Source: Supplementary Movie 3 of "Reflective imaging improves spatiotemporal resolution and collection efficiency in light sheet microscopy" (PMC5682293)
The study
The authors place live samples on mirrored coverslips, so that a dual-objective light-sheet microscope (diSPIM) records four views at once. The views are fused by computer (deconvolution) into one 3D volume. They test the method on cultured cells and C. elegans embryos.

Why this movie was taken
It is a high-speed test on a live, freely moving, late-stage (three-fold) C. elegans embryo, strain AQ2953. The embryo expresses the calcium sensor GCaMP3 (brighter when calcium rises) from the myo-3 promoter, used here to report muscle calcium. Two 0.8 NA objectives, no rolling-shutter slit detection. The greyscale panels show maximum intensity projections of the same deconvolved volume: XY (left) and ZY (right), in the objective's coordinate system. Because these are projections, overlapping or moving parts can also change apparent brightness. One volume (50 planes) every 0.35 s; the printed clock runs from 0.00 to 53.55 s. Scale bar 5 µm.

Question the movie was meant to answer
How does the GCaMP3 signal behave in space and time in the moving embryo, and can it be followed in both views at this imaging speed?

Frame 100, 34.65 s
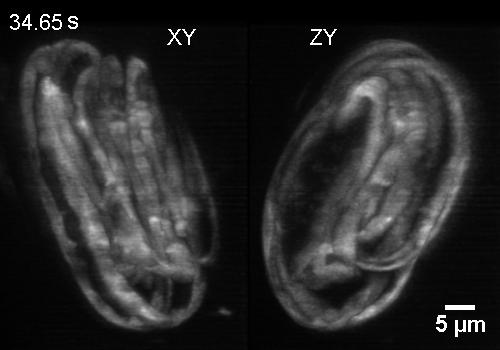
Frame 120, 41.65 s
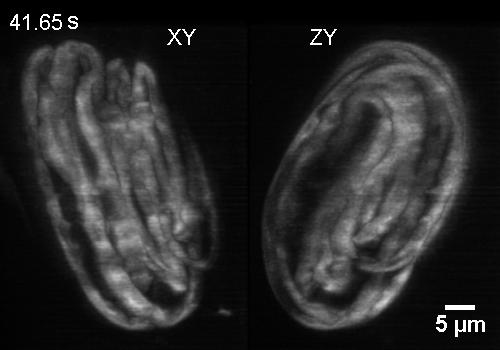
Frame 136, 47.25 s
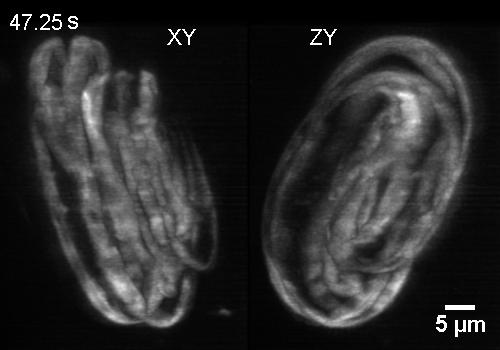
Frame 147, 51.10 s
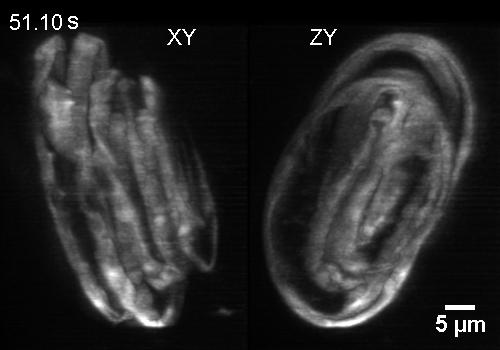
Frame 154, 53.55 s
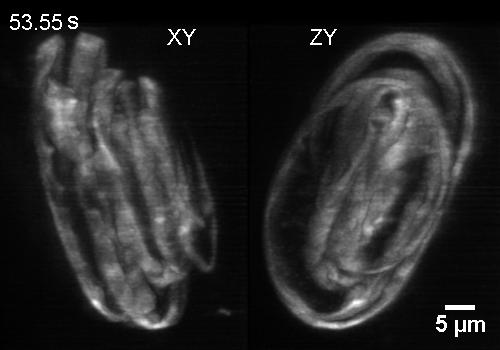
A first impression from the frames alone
The intense flares stop at about 28 s although the embryo keeps moving. Saturating flares occupy the hook, cap and spindle segment repeatedly before about 27 s. After the body-wide shift at 28.00 s, activity is only moderate, yet the body slides at 40.60 s and rearranges strongly after 46 s. The notes record only about a tenth loss of dim background, too little for bleaching to explain this alone. Movement therefore does not require flares this bright. Inference: the flares may be a separate mode (strong intrinsic or tonic firing) from the calcium that drives ordinary movement; they may be suppressed by light exposure, or the posture change at 28 s may have altered sensory or mechanical input. With one embryo, chance is possible.

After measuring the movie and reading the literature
Bright coil flares end; one flares elsewhere
In one moving worm embryo the brightest muscle calcium flares end at about 27 seconds while movement goes on, but at least one other body region then flares just as strongly relative to its own baseline, so large flares become fewer and do not simply stop, for reasons one recording cannot show.

Tests that cannot be run come first: dark pauses, light dose, a reference dye, and more embryos. The cause is therefore open. One of the tests I added came out against my first reading, that activity had simply moved.

Late C. elegans embryos fold inside the eggshell and move with body-wall muscle. The first reader saw intense flares stop at 28 s while motion went on. In brightness this is right. Three waves light the inner coil near 8, 17 and 23-24 s; bright pixels then fall from a mean of 956 to 22 in 28-40 s. The fade occupies 25.9-27.3 s, before the 28.00 s body shift. Median and dim background are flat, and 20% uniform dimming would leave 340 bright pixels against 64 seen. Whole-body motion is unchanged (median flow 0.95 and 0.93 px/frame).

But 'stop' is too strong. A band at the left edge of the ZY view more than doubles in one volume at 29.05 s, reaching dF/F 1.37, and flashes again until 37 s and at 44-46 s, with the edge fixed. It is dim at rest and never saturates. This is 1 of 6 hand-chosen regions in 28-40 s, picked after I saw the paper's own trace; a blind, motion-gated search finds it too. Lower-edge brightening after 40 s may be movement.

Relocation is not the whole story. Rises above 1.0 drop from 9.0 to 3.2 (XY) and 8.2 to 2.4 (ZY) events per 10 s in 27.5-40 s. Where local motion is low, rising pixels fall about tenfold in both views. Rises above 0.6 without that gate hardly change in number, and larger ones return at 40-46 s, when the body slides. So large flares become rarer, not absent.

Movie 4, the single comparable recording, also starts brightest and declines. Relative activity pauses and returns, but no equal-length change in it is as deep as this drop (0.80 against 0.73). That weakens an 'ordinary bout' account and leaves light onset or exposure possible, at about 25%. Ordinary intermittent activity remains best at about 50%. A separate firing mode is untested, and a posture trigger at 28 s fits the timing badly.

The source paper shows the coil flares fading by 27.3 s (Fig. 2) and plots left-edge transients at 29-37 s in all four raw views (Supp. Fig. 3b); the passages read do not discuss a stop. The nearest other paper opened, PMC9448323, reports late-embryo bouts and pauses. New here is only a measured fall in coil flares with continued movement, in one embryo.

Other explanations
(1) Light: an onset response or later suppression, about 25%. For: both movies (2 of 2) start bright and their brightest signal declines. Against: new transients at 29 s and returns in Movie 4 under continued imaging. The needed test (dark pauses, light dose) cannot be run here.
(2) A separate strong-firing mode independent of movement calcium, about 10%. For: motion goes on without bright flares, weak correlation. Against: left-edge dF/F as large as the early flares; correlation is positive; whole-body flow is a poor test of local contraction. Needs muscle-by-muscle calcium and shortening, not available.
(3) Posture change at 28 s, about 3%: flares fade before it, and posture correlation with 29.4 s is already 0.79 at 27.0 s. A slower posture effect is untested.
(4) Bleaching, display scaling or depth and attenuation alone, about 7%: flat median and dimming simulation argue against, but the tagRFP-T reference carried by the strain is not shown and clipping limits the test.
(5) Other or unknown, about 5%. Pure chance timing is not separable from the bout explanation with n=1.

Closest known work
PMC5682293 (source, passages and figures opened): same recording, plots early coil flares and later left-edge transients; does not discuss the fall in large flares. PMC9448323 (Ardiel 2022, passages read), nearest other paper: late embryos alternate movement bouts and pauses, slow wave twitch with 25-50 s period, RIS driven; spontaneous contractions persist without synaptic release. Same: intermittent late-embryo motor activity. Differs: brightfield, seam cells and RIS, no muscle calcium in the passages read; this embryo did not pause. PMC12799128 (passages read): early GABA inhibition of embryo motion. PMC12135013 (abstract only): light-evoked escape. Ardiel 2017 Biophys J (single-view predecessor) is known from citations only; not found or read, so it may already show this. Left as new: only the measured fall in coil flares while motion continues, in one embryo.

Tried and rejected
Simple relocation as a full explanation (rejected: gated rises fall about tenfold). Bleaching by simulated dimming to 20% (rejected). Raw frame difference as motion (brightness-contaminated; replaced). Posture trigger at 28 s (timing wrong). Sliding as cause of left-edge brightening (edge fixed). Block event counts (XY >1.0 from 10.8 to 2.1 and ZY from 12.4 to 7.6 blocks/frame in 27.5-40 s) are affected by sliding. The motion gate removes flares in moving muscle, and at its strictest (1.0 px, >1.0) it finds no events at all, even in the early flares, so that setting is uninformative. Calcium-motion lag in Movie 4 is confounded by its trend. Lower-edge late rise (0.58 at 52.8 s) coincides with rearrangement and may be movement.

